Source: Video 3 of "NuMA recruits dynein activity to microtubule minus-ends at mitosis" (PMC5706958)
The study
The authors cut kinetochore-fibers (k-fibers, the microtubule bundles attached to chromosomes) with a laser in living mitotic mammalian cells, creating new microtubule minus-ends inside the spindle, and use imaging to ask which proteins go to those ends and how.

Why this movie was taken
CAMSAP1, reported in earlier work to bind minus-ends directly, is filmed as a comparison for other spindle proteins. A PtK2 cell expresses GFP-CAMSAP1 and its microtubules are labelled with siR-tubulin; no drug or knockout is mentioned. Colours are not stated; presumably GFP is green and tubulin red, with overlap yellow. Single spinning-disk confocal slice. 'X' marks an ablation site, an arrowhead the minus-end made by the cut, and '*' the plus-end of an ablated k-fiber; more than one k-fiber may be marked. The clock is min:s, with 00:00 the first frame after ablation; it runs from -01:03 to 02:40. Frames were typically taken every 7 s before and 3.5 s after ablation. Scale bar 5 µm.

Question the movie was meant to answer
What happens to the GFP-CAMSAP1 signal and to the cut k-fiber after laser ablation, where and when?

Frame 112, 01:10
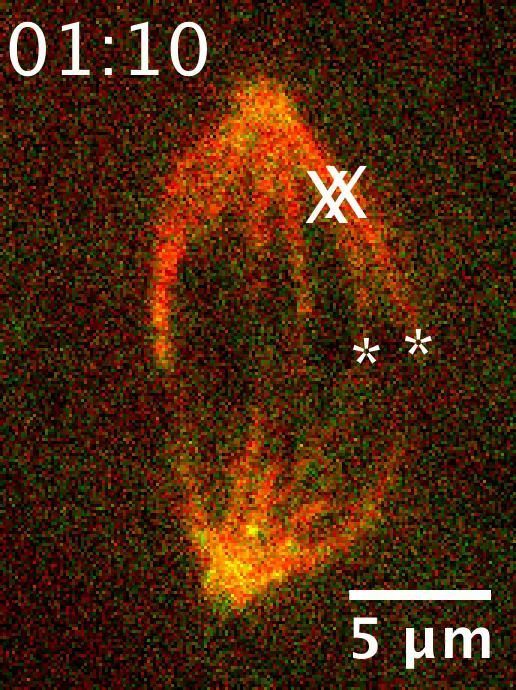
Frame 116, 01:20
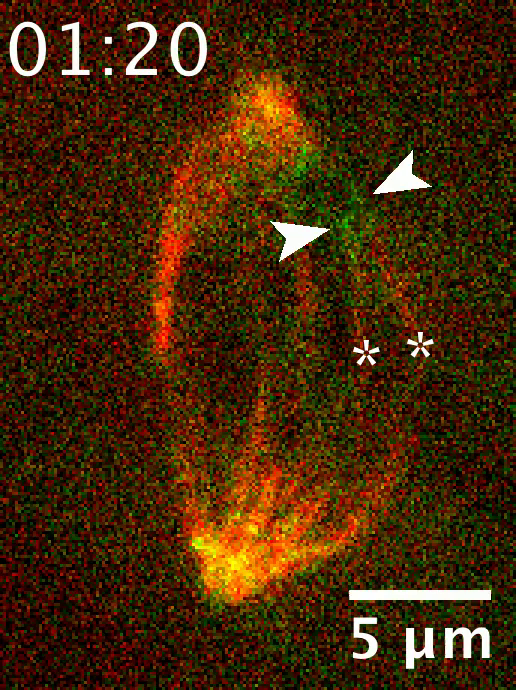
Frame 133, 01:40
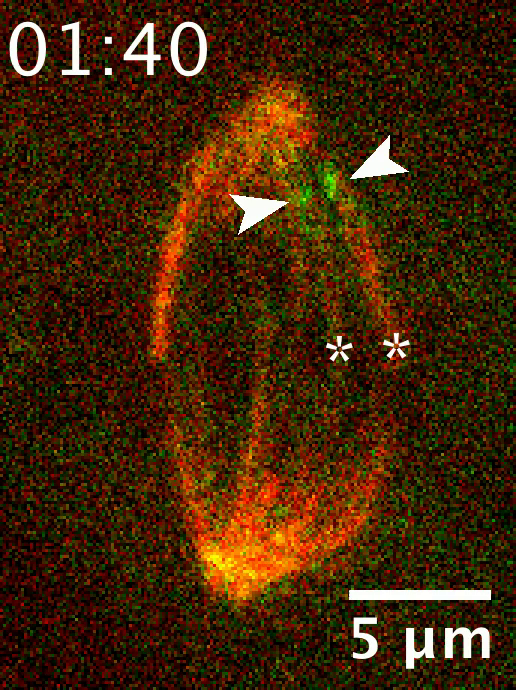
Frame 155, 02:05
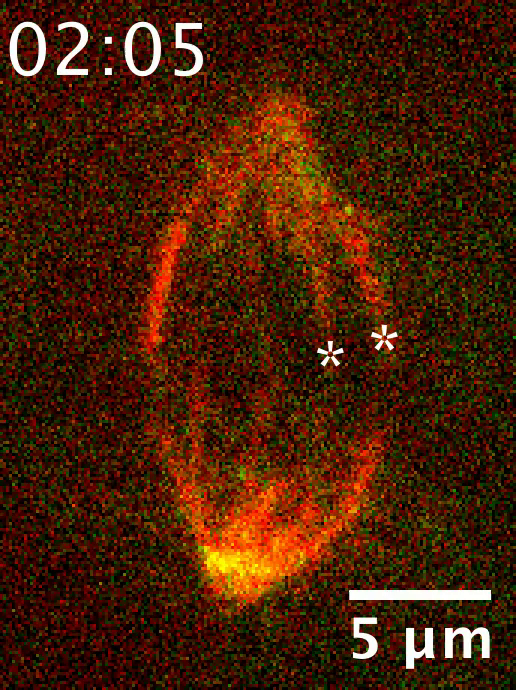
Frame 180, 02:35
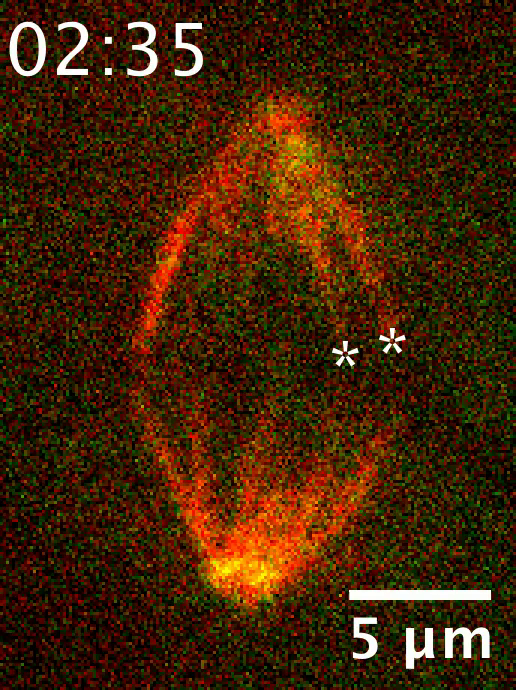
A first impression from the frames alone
The repaired pole keeps a one-sided, CAMSAP1-rich shoulder long after the stub merges. Seen: the first stub's GFP-CAMSAP1 focus weakens from 00:50 but can still be followed as a spot on the pole's stub-side edge at 00:55–01:10. From about 01:20 to 02:30 the pole is broad and lopsided, and its strongest GFP/tubulin overlap lies on that flank instead of being centred as before the cut. Inference: CAMSAP1-bound minus-ends may have been delivered to the pole's edge and kept as a partly separate domain rather than mixed in or released. This goes further than the notes, which treat the focus as simply becoming inseparable from the pole. Repair could therefore leave a lasting imprint on pole architecture. Denser microtubules there, or pole rotation, could look the same.

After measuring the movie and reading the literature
Lopsided repaired spindle pole is real, cause unclear
In one cell, after a cut chromosome fibre is pulled back to the spindle pole, a tag for microtubule minus-ends is brighter on that side of the pole for over a minute, but most of the imbalance appeared before the main bundle arrived, so the movie does not show that the delivered ends cause it.

One cut fibre, one pole, one cell: that is the whole basis here, and the key test of the first reader's idea comes out against it as a sufficient cause. The pole's lopsidedness begins before the cut fibre's main CAMSAP1 focus arrives.

The observation itself largely holds. GFP-CAMSAP1 gathers on the new minus-end, and the spot can be followed beyond its last arrowhead onto the pole's left flank until about frame 125. The left/right GFP ratio at the pole tip rises from 1.05 before the cut to 1.44-1.50 around and after arrival and is 1.37 at the end. All 17 late distinct frames exceed every pre-cut frame, or 15 of 17 in a shorter cap; a stricter mask gives a weaker skew of about 1.2. Tubulin looks balanced, but its channel is clipped. The pole is not broader than before.

Timing is the difficulty. The ratio is already 1.31 in frames 73-90, unchanged when the focus is masked out, and these frames cannot be separated statistically from those after arrival. Corrected for fading, left-side GFP rises from 106 to 155 before arrival and to about 173 after, so arrival may add about 11%. That correction rests on one reference arm. Faint green spots run ahead of the main focus in frames 56-60, so an early delivery of other severed ends is not excluded.

I first attributed the skew to the pole shifting sideways. The two change together over the whole movie (r=-0.73), but the link is not significant after a quadratic trend is removed, within late frames, or frame to frame. Displacement is therefore seen, but not shown as the cause. A slice or focus effect also stays open.

No other movie is a clean replicate. The dynactin pole skews toward the cut, the NuMA pole away from it, both with saturated green; the NuMA-knockout CAMSAP1 movie has no delivery. The second cut gives skew toward its own side, but its foci still lie in or near the measured region.

Fig. 1E shows this same cell, with a kymograph in which the track merges with an inward-moving pole. The paper reports CAMSAP1 falling at new ends with time, and no side-to-side measure was found. The nearest other paper opened, on re-anchoring of ablated fibres, times the event but not the pole's later shape. What remains is a small, real, single-pole asymmetry of unknown cause.

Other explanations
1. Delivered ends kept as a distinct flank domain (about 17%). For: track to frame 125, flank peak to the end, some gain after arrival. Against: early onset; transit and post not separable; identity lost at about frame 129; paper reports CAMSAP1 falling at ends after 5-10 s.
2. Early delivery: other severed ends reach the pole ahead of the main focus (about 10%). For: faint green spots ahead of it in frames 56-60. Against: not followed beyond frame 65; the gap ahead of the focus is dim in frames 73-90. It would soften the early-onset objection, and is not excluded.
3. Slice or mask geometry: leaning pole, part out of focus, CAMSAP1-poor shafts in the right third (about 18%). For: one slice; weaker skew in the high-threshold mask. Against: present in short caps and averaged maps. Needs z-stacks.
4. Tubulin density, noise or display (about 5%). Red L/R is flat but clipped; 17 of 17 and 15 of 17 late frames exceed all pre-cut frames.

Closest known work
Nearest opened: PMC5706958 (source), the same cell: poleward delivery and merging of a CAMSAP1-marked end; pole skew not reported. PMC6635507 (Taulet 2019, passages opened): re-anchoring of ablated k-fibres with IFT88/NuMA; measures time to re-anchor, not later pole shape. PMC7117910 (Suresh 2020, passages opened): needle-pulled k-fibres pivot around poles in PtK2; no cut or CAMSAP1. PMC9398449 and PMC9365394 (abstracts only): about half of kinetochore microtubules do not reach the pole in human cells. Elting 2014 and Sikirzhytski 2014 are cited by the source, but my searches did not return them; unread. Left as new: only the measured one-sided GFP-CAMSAP1 skew at one repaired pole, and its early onset.

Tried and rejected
Pole broadening: absent. Pole displacement as cause: fails quadratic detrending, post-only and frame-to-frame tests. My earlier statement that left GFP is only retained while the right is lost: reversed by fading correction. Leakage of the focus into the transit measurement: excluded by masking. GFP/tubulin map: red clipped. Top-pole control from the first mask: mask collapsed after the second cut. Tracking after frame 129: jumps among pole peaks. GFP patch offset from the tip: too noisy (-0.05 to -0.13 µm).

